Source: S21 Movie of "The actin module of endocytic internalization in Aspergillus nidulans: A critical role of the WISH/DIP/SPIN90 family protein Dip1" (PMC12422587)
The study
The authors tag F-actin reporters and endocytic proteins with fluorescent proteins, film them in living hyphae (the fungus's tubular cells), and delete or inactivate genes for actin regulators to test what each does in endocytosis and growth.

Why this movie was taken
It belongs to the part on Srv2/CAP, a protein that promotes depolymerisation of actin filaments. The cell lacks the srv2 gene (the label in the frames spells it "svr2" and calls the cell a germling). It expresses Lifeact-GFP, which binds F-actin; in this fungus it labels cortical endocytic patches, among other structures. "Worm" in the label is the authors' nickname for a type of elongated F-actin structure. Single panel, contrast inverted: darker means more Lifeact-GFP. Images were taken every 200 ms; the printed clock (seconds.milliseconds) runs from 0 to 119.4 s. No scale bar is visible in the first and last frames, and the cell's orientation is not labelled.

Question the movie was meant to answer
What forms do F-actin structures take in a cell without Srv2, and how do they behave over about two minutes?

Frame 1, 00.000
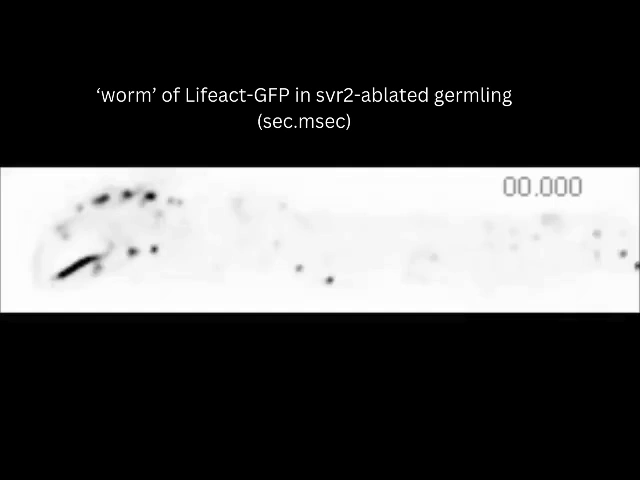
This germling builds actin at its cortex to take in membrane. In fungi generally, each endocytic patch is a small Arp2/3-branched actin network that helps bend the plasma membrane inward against turgor. It lasts only seconds to tens of seconds (about 25 s in wild-type budding yeast, PMC5014199) before cofilin and its partners take it apart. Srv2/CAP helps cofilin dismantle filaments and recharges the released actin with ATP for reuse. In growing hyphae, patches concentrate in a collar just behind the tip, where endocytosis retrieves membrane delivered by exocytosis. Without Srv2, the question is whether F-actin still forms discrete, short-lived patches or persists and grows into larger assemblies.

At the start, the cell holds both forms. Lifeact-GFP marks compact patches along both sides of the rounded end, probably the apex with its collar (one frame cannot show whether it is growing), and sparser ones farther along the cell. One of the patches near this end is already elongated. Near the same end lies the "worm", a dense, slightly bent rod several patch diameters long, with a faint curved tail at its inner end and a weak spot beside it. Its strong signal suggests many filaments packed together, perhaps a bundle or an overgrown patch network. One frame cannot show whether it arose from a patch, or whether it is stable or turning over.

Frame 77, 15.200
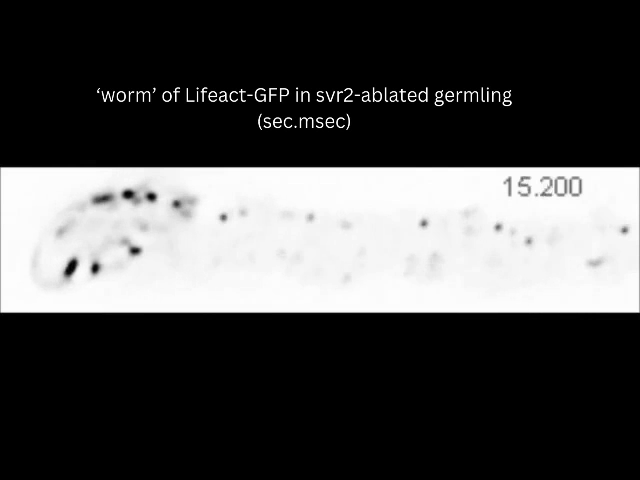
The worm swings and shortens within seconds, so it is not a static, fully stabilised bundle. During the first 2 s its inner end hooks over onto the weak spot beside it. They part at about 2.4 s, and by 3 s the spot is a compact patch that persists; either the worm left filaments there or a patch assembled at the contact site. The worm's faint inner tail disappears, and its outer end draws back and reaches out several times before the worm settles as a thick, dense stub less than half the original length. Allowing for display contrast, which is rescaled from frame to frame, its Lifeact-GFP signal falls by about two thirds while the new patch stays nearly steady. Net filament loss would explain this, perhaps through cofilin and Aip1 acting without Srv2; so would the rod tilting out of the focal plane.

One of the two neighbouring patches is gone by 5 s. Along the opposite cortex, the elongated patch and two compact ones hold their positions throughout, suggesting slow turnover, whereas patches farther along the cell appear and vanish within seconds. Loss of Srv2 therefore does not abolish patch turnover.

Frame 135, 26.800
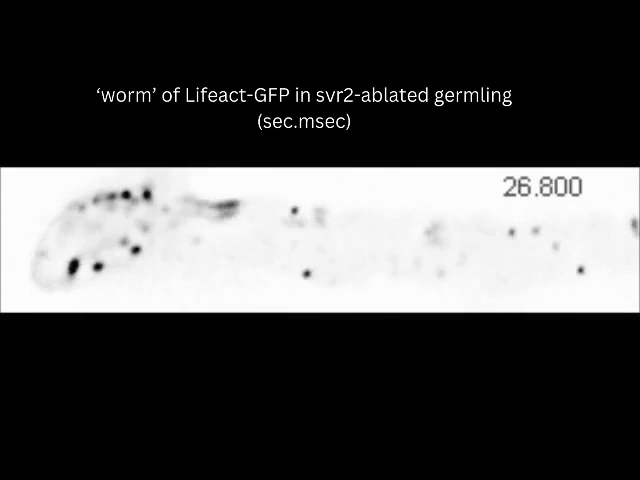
The germling forms a second elongated F-actin assembly, so such structures are not confined to the original worm. Just behind the apical patches, Lifeact-GFP marks a faint ring or loop. The patch on its edge fades by about 19 s, and the ring then opens on one side. Between 24.8 and 26.8 s the signal becomes a stretched bundle of at least two strands, densest at the end away from the apex. This change within 2 s suggests that existing filaments were pulled out or rearranged, perhaps by myosin or by movement of an organelle they surrounded; rapid polymerisation or movement through focus is also possible.

The worm's stub and its two neighbouring patches persist with only small fluctuations, so the earlier shrinkage has largely stopped. By contrast, the elongated patch on the opposite cortex weakens into small spots, so it is turning over after all. Farther back, new patches still replace old ones; one assembles around 21 s and remains at 26.8 s.

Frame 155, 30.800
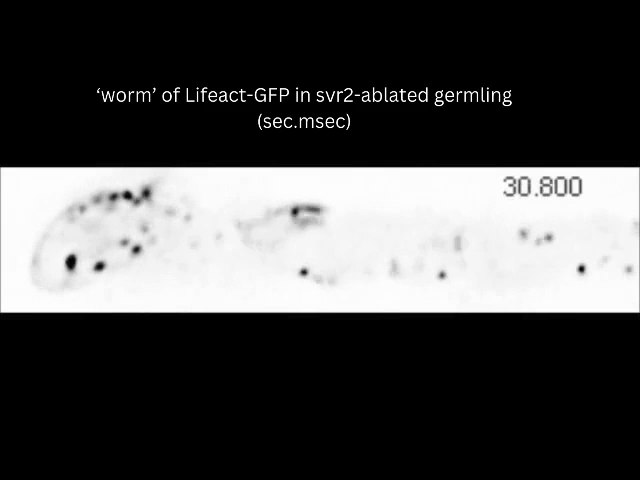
The second elongated assembly now travels along the germling away from the apex, changing shape as it goes. Its leading end advances by most of a cell width in about 3.5 s, fastest at first, then pauses, while its trailing end follows more slowly. Growth at one end alone would not move both ends, so sliding of filaments, or assembly at one end with loss at the other, fits better. Pulling by anchored myosin or rearward flow of formin-made cables could drive this, but neither is labelled.

The strands converge into a dense S-shaped rear by 29.4 s, then that part thins into a faint open loop and the strongest signal lies at the front. A patch near the cortex stays put as the strands pass over it, so it appears to be anchored separately, perhaps at an endocytic site.

The original worm's stub and its neighbours remain nearly unchanged. Farther back, a faint patch strengthens while another fades, so ordinary turnover continues alongside this moving assembly.

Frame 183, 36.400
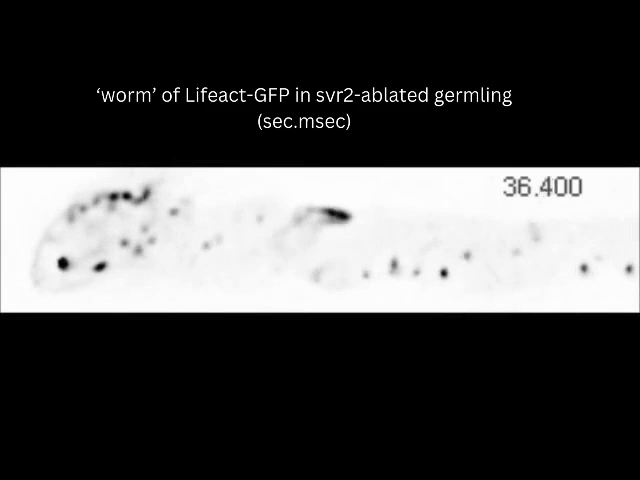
The moving assembly condenses from a splayed array into a compact, worm-like rod. At first its front barely moves and two parallel strands lie side by side. From about 32.6 s it resumes its advance away from the apex, more slowly than before, and the strands draw together at the front, nearly merging by 36.4 s. The trailing strands briefly strengthen around 32.6 s, then fade and draw forward. Lifeact-GFP is thus redistributed toward the leading end, probably as filaments slide together and are crosslinked, perhaps by fimbrin. Front assembly with rear disassembly, or rotation superimposing the strands, could look similar.

The compact spot at the rear of the dense strand disappears by 33.6 s, and a patch on the opposite cortex fades into a faint curve, both compatible with patch disassembly.

The original worm's stub rounds up and, after about 34 s, shifts slightly toward the apex, so it remains mobile. One neighbour persists while the other weakens. Farther back, some patches last under a second or two; others strengthen.

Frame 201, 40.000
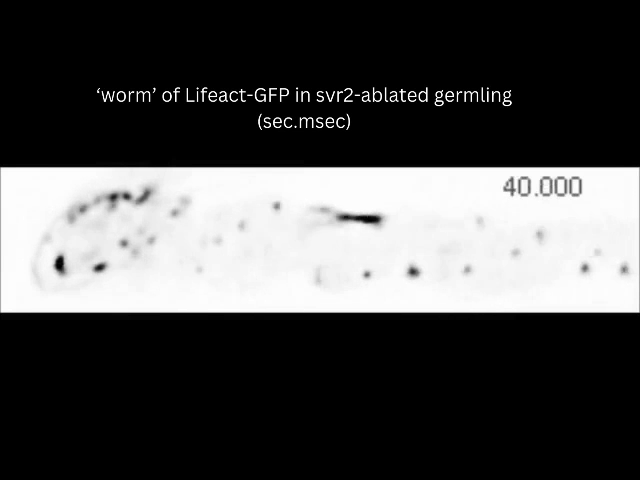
The moving assembly has become a single straight rod, as its strands zip together while it slides on away from the apex. Its front advances almost steadily, by roughly two fifths of a cell width. The lower strand of the trailing fork fades or joins the main one between about 38 and 39.4 s. The dense core lengthens because its front outruns its rear, which also moves forward but only about half as far, leaving only a wisp of tail. Steady transport plus lateral crosslinking of filaments from the fork fits this, though continued assembly at the front with loss of the lower strand remains possible.

The original worm's stub, earlier rounded, stretches along the apical cortex after about 38.8 s, so even this long-lived F-actin mass can still be remodelled; rotation could look the same.

Farther back, a strong cortical patch is lost within about a second after 37.6 s, showing that fast disassembly does not require Srv2. Nearby, an elongated patch fades as its weak neighbour strengthens; they may have merged, or one may have disassembled as the other grew.

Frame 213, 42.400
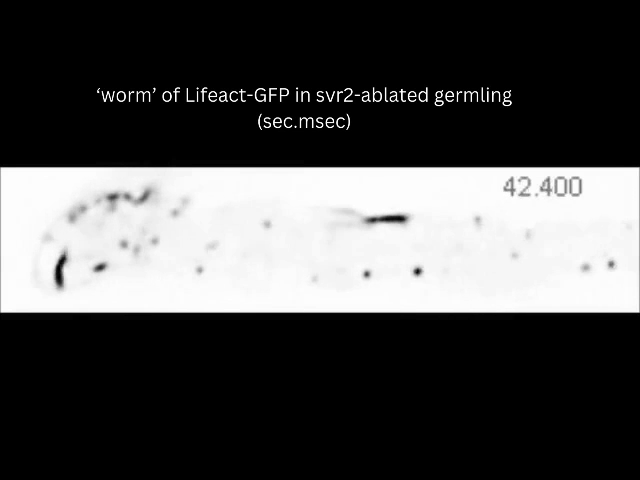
The original worm's stub abruptly regains a rod shape, while the second rod keeps travelling. The stub stays compact until about 41.6 s, then doubles in length along the apical cortex by 42.4 s. Its Lifeact-GFP signal also doubles, allowing for the rescaled display contrast, while the neighbouring patch's signal hardly changes. Rotation of an existing bundle into the focal plane best fits so fast a joint gain; unfolding alone would spread signal rather than add it, and new assembly would have to be very rapid. The earlier shortening may therefore have been largely tilting.

The travelling rod slides about another third of a cell width away from the apex, slightly faster than before. Both ends advance at a similar rate, length changes little, and the faint forked tail follows, fitting transport of an intact bundle, although balanced assembly and loss remains possible.

Below it, a strong cortical patch breaks up by 41.2 s and a compact one is back almost beside it by 42 s, perhaps a new assembly at a nearby site. Its neighbour persists. Farther back, one patch shifts toward the apex, perhaps riding on an internalised vesicle.

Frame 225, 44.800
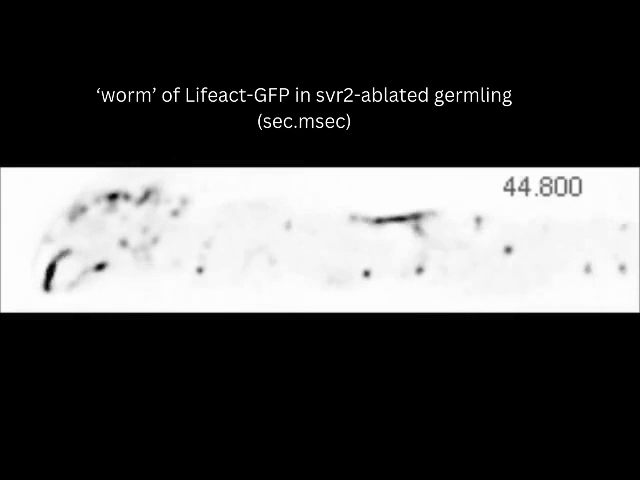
The travelling rod comes apart at its leading end, so its bundling is reversible. From about 43.2 s its front splays, and by 44 s it forks: one strand continues away from the apex while a weaker one bends into the cytoplasm. The front still advances, but the dense rear barely follows, so the assembly stretches and thins. Filaments sliding apart, with some pulled along a different track or held by an obstacle, would explain this; new filament growth at the front could too.

The original worm lengthens further and tilts by 43.2 s, then holds its length. Between 44.4 and 44.8 s its inner end narrows into a weaker, bent tail, perhaps from fraying, filament loss or bending out of focus. Its persistent neighbour gains a faint tail toward the worm's outer end, suggesting that this "patch" can also extend or feed filaments into a thin bundle.

Ordinary turnover continues: the strong patch below the rod weakens within 0.4 s, while another farther back strengthens over about 2 s.

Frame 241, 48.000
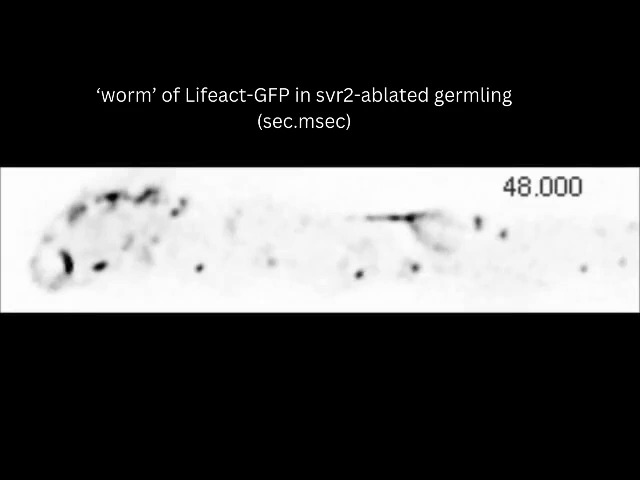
The original worm leaves the apical cortex and moves into the cytoplasm as a shorter dense core. By 45.4 s its inner tail is gone; the core then pulls away from its outer end, leaving a weakly labelled remnant at the cortex, and turns crosswise. Between 44.8 and 46.4 s its length and its contrast-corrected signal both fall by about half, so part of the rod has probably tilted out of the focal plane or been lost. By 48 s it bows around a rounded, weakly labelled zone whose other side is the cell's own apical cortex. Detachment from a cortical anchor followed by pulling would fit; the worm may drape around an organelle, but none is labelled, and the zone could simply be tip cytoplasm. Loss at the outer end with growth inward is less likely to explain the rotation. The neighbour's tail sweeps toward the worm's outer end, then vanishes, so that extension was transient.

The travelling rod nearly stalls at its front while its rear draws up. Its side branch lengthens across the cytoplasm until about 47 s, then fades and becomes more curved, perhaps through filament growth or pulling followed by loss or defocus.

Behind it, one patch wanders, dims at 47.4 s and is strong nearer the cortex by 48 s, either by moving or being replaced.

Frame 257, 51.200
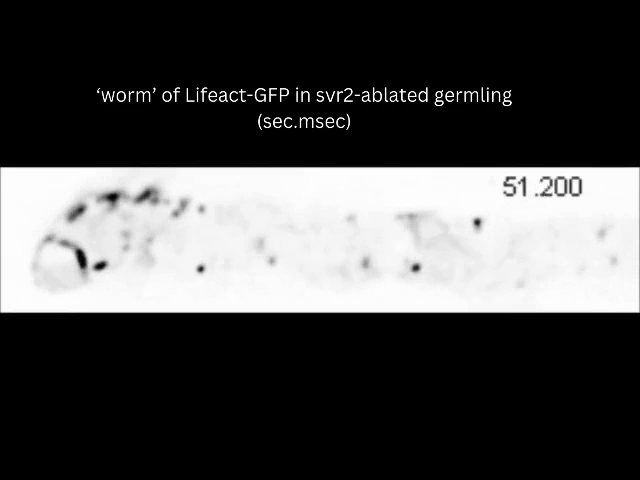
The travelling rod breaks down within about three seconds, so even a large F-actin bundle is not permanent without Srv2. From 49 s its trailing end retracts while its front hardly moves. The remaining core then fades, leaving a faint web by 51.2 s. Severing and depolymerisation by cofilin and Aip1 could do this, as could unbundling or drift out of focus. Its side branch briefly reaches toward the opposite cortex at 48.6 s. A compact spot lies there by 49 s and is gone by 50.2 s, perhaps condensed branch filaments or a separate patch.

The original worm, in contrast, reorganises. Its cortical remnant disperses by 48.6 s as the core swings obliquely; a thinner arm then extends from the other end, nearly reaching a small, strengthening patch on the apical cortex by 51.2 s. Filaments drawn from the core or growing from the patch could bridge this gap. The arm, the core and the apical cortex now enclose the zone at the cell's extreme tip. The zone holds a faint Lifeact-GFP haze on the side of the vanished remnant, so an organelle there remains a guess.

Farther back, one strong patch largely disappears between 49 and 49.6 s while its neighbour strengthens, so patches still turn over independently.

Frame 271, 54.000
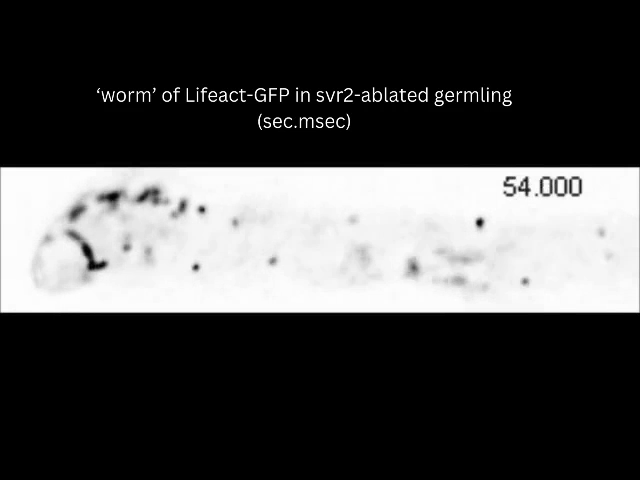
The original worm lets go at one end and joins its neighbour at the other, so these F-actin masses can exchange partners within seconds. Its arm meets the small apical cortical patch until about 52.2 s, then a gap opens by 53 s as the arm thickens and swings away along the cortex toward a stronger patch. Meanwhile the core's other end closes on the persistent neighbouring patch, and by 54 s they form one continuous hook. Filaments sliding along the worm and crosslinking to the patch network would fit; overlap in projection could also look like joining. The worm still closes off the zone at the cell's tip.

The second rod's faint web fades near the cortex, while two weak, roughly parallel strands appear farther from the apex after about 52 s. They may be remnants of the rod, so its breakdown was perhaps partly unbundling, or they may be new cables.

Nearby, a strong patch becomes diffuse between 51.6 and 52.2 s, and another peaks and is lost by 53 s. Rapid patch disassembly thus continues without Srv2 beside the long-lived worm.

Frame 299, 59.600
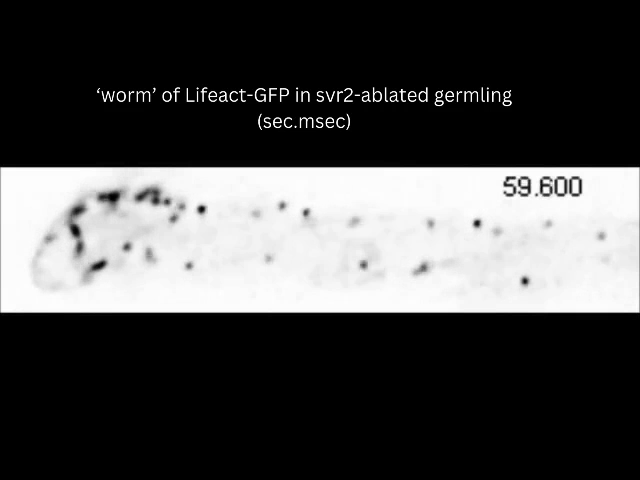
The original worm exchanges one partner for another: its arm joins a different apical patch from the small one it left, then the worm separates from its neighbour. The arm swings to a stronger, elongated patch nearer the opposite cortex, straightens and strengthens, and meets it by about 56 s, so the worm briefly bridges both patches; the small tip patch stays separate and weak. From about 57.8 s the junction with the neighbour thins, and by 59.6 s it is open. The worm is then shorter and beaded, with its densest Lifeact-GFP near the apical patch rather than the neighbour. Filaments sliding toward the apical end, perhaps pulled by myosin, would explain this shift; severing at the junction plus assembly at the other end could too. The neighbour stays strong, so the join did not merge the two permanently.

The second rod's remnants briefly form a faint crossed web, then largely disappear by 57.8 s, consistent with filament disassembly, though defocus is possible. Nearby, a patch gains a thin tail pointing away from the apex at 56.8–57.8 s, then weakens and elongates, perhaps linked to a short cable. New patches strengthen along the cortex behind the apical cluster, so endocytic actin assembly continues.

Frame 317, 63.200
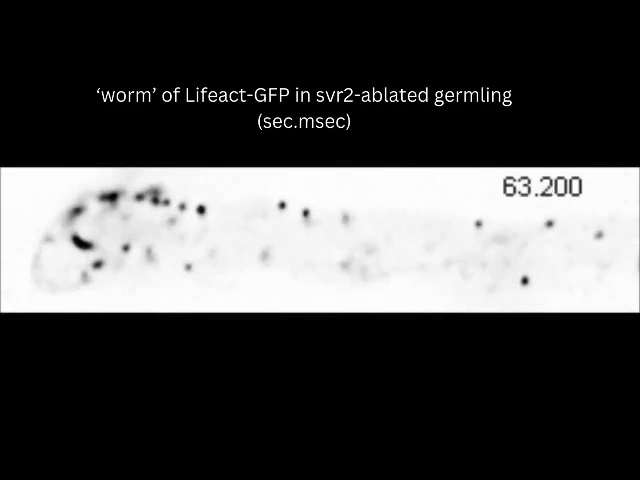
The original worm lets go of the stronger apical cortical patch and becomes a dense rod again, so its attachment there lasted only a few seconds. Its weaker inner segment shrinks into the core by about 60.8 s, and a clear gap from the patch opens by 61.4 s. The compact core then swings crosswise and lengthens, becoming a dense crescent by 62.6 s. Its total signal more than doubles from 60.8 to 62 s, allowing for display contrast, so repacking of the filaments already visible cannot explain the recovery alone. Rotation into the focal plane as the core swings fits best; fresh assembly could add signal. The earlier beading was therefore not the start of terminal disassembly.

The neighbouring patch sheds its faint outer tail between 60.2 and 60.8 s, leaving a weak spot nearer the cortex, and becomes compact. It stays separate from the worm.

Farther back, an elongated patch condenses into a strong spot by 60.2 s, then is almost gone by 61.4 s, whereas another on the same side persists throughout. Without Srv2, patch lifetimes thus remain very uneven.

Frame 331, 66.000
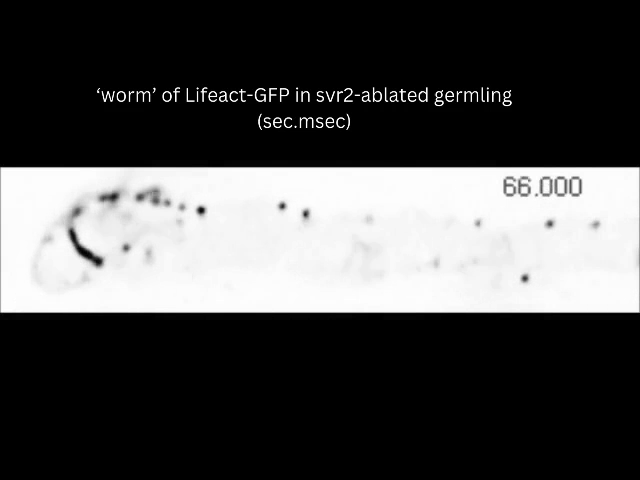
The original worm stretches back out and rejoins the patch it released at about 59 s, so this is a repeatable association. From 63.6 s the crescent lengthens in both directions, more than doubling by 66 s and becoming slimmer. Its total signal rises with its length, allowing for the rescaled display contrast, so filaments sliding apart within a fixed visible bundle would not be enough. A bent bundle straightening and turning into the focal plane fits better, though polymerisation could contribute; its final length is close to that of the worm at the start.

The neighbouring patch stays in place, dimming only modestly once contrast is allowed for, as the worm's end approaches. They touch by 65 s and are continuous by 65.6 s, then Lifeact-GFP strengthens at the junction. The patch therefore acts more like a docking site than a moving partner, perhaps through shared crosslinkers; overlap in projection remains possible. At the other end, only a faint bridge reaches the stronger apical cortical patch.

Farther back, a patch appears at the cortex by 64.2 s and is nearly gone by 65.6 s, while several strong patches persist, so turnover remains uneven without Srv2.

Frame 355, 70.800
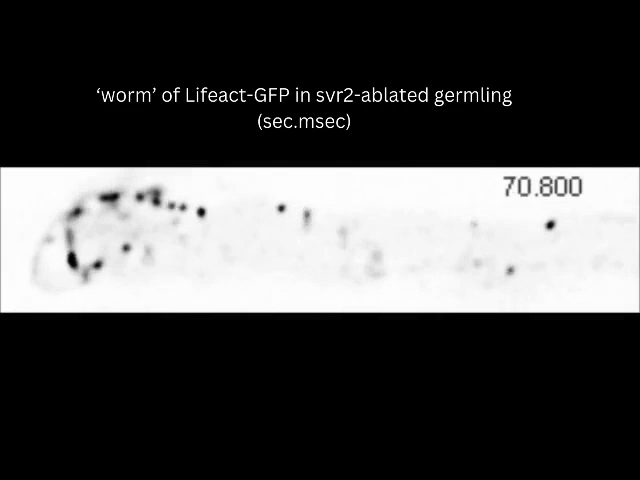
The original worm redistributes its F-actin into a compact core, keeping thin links to its partners. Its bend sharpens by 66.8 s, and by 67.6 s the worm divides into two dense segments while its junction with the neighbouring patch thins to a strand. Between 68.4 and 69.2 s the segment nearer the apical cortical patch fades to a faint arm, as the other becomes shorter and denser. Filaments sliding into the core would explain this paired change within 0.8 s; severing of the fading segment or tilting could contribute. The arm briefly reaches the apical patch, then weakens there by 70.8 s. The neighbour dims, then recovers in place, supporting a docking site. A short branch strengthens where its strand bends, perhaps another attachment.

Farther back, one patch moves inward and toward the apex by 67.6 s and is gone by 68.4 s, resembling actin carried on an internalised vesicle before disassembly. A previously persistent patch elongates inward and fades by 70.8 s, so even long-lived patches turn over without Srv2.

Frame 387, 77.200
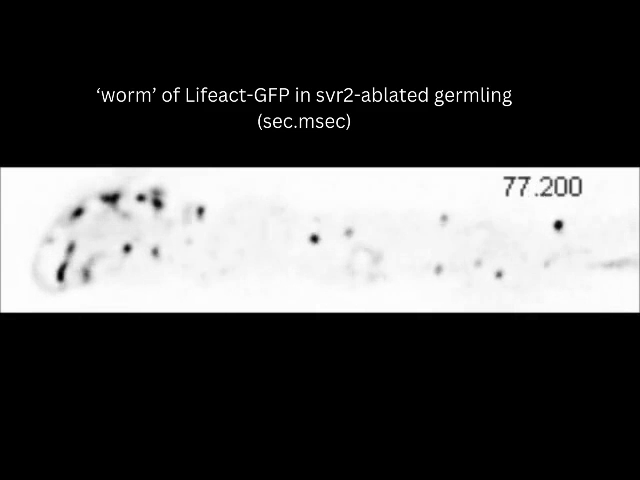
The original worm separates from both partners but stays a dense bundle, so its persistence does not depend on attachment to either patch. Its strand to the neighbour has largely gone by 73 s, and a gap separates its arm from the apical cortical patch. The arm strengthens by 74 s, fades, then partly recovers, while the core shifts toward the nearby cortex. Filaments sliding between core and arm could explain this, though tilting could too.

The long-lived neighbour instead opens out: by 75 s its compact signal becomes a weak, hooked strand, with a faint arm curving toward another patch deeper in the cell. It was therefore a remodellable actin assembly, not the fixed docking site I suggested. Unbundling, or loss of part of its network, would fit.

Farther back, a cortical patch is lost between 75 and 76.2 s, while a compact spot lies well inside the cell, perhaps actin on an internalised vesicle. From 75 s, Lifeact-GFP also marks a faint strand along the cell axis, probably an actin cable, showing that linear arrays can form without Srv2.

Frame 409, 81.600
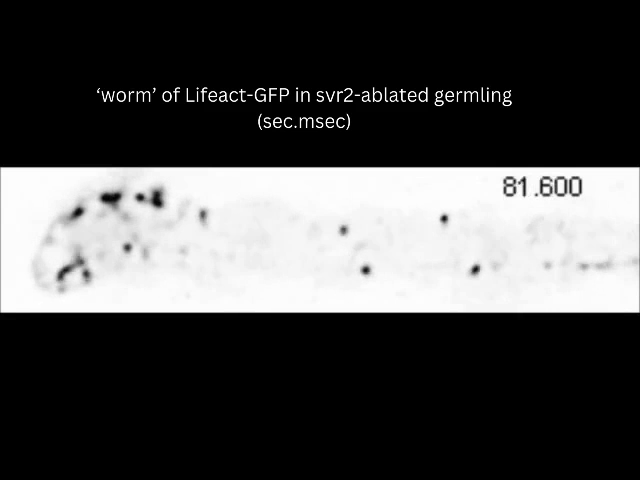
The original worm rejoins its long-lived neighbour, so it can bind this partner again even after the neighbour has opened out. First the worm shuffles F-actin along its length: by 78.6 s the core thins while the arm strengthens, and by 79.4 s this reverses. It packs into a thick oblique rod at 80.2–80.8 s, then slims and bends until it meets the neighbour in an arch at 81.6 s. Filament sliding and re-crosslinking would explain this back-and-forth, though tilting could contribute. The neighbour's arm shortens as its base regains a compact form by 80.8 s, so its opening was reversible rather than the start of disassembly.

The apical patches on the opposite cortex barely change. Farther back, a strong patch blurs between 78 and 78.6 s and is nearly gone by 80.8 s. A faint Lifeact-GFP ring strengthens on one side from 79.4 s and gives way to a compact patch by 80.8 s, unlike the earlier ring that opened into a rod. The axial strand becomes beaded by 81.6 s, perhaps through severing.

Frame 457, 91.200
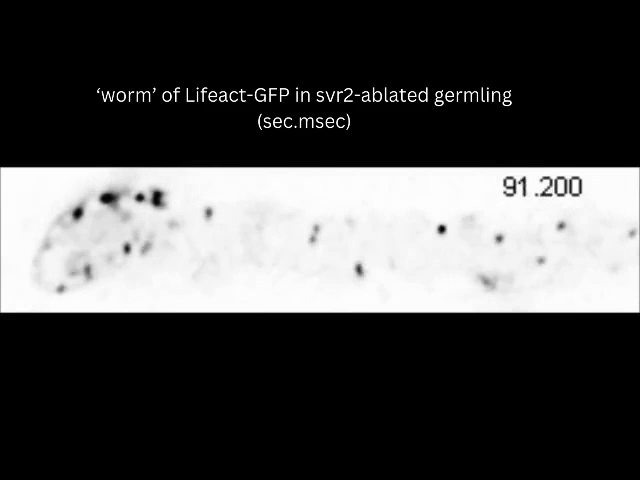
The original worm collapses after more than 80 s, so even this long-lived bundle is not permanent without Srv2. At 83.2 s it is still dense and arches from its neighbour to a new patch on the cortex of the extreme tip, a third contact site. By 84.8 s the core has given way to a faint ring beside that patch; by 85.6 s only a short cortical streak is left there, and by 86.4 s weak cortical spots. Loss this fast, while the opposite apical patches barely change, argues against a whole-cell focus shift. Unbundling followed by severing, probably by cofilin and Aip1, would fit; the worm alone leaving focus is also possible.

At 88 s, a faint bar of Lifeact-GFP runs inward from the small apical patch and, with the apical cortex, outlines the rounded, weakly labelled zone at the tip, perhaps thin leftover filaments around an organelle. The neighbour separates, dims around 88 s and recovers, with a faint hooked arm by 91.2 s, so it outlasts the worm.

Farther back, the beaded axial strand disappears by 88 s, compatible with severing. Several patches vanish and new ones assemble after 86.4 s, while one persists throughout.

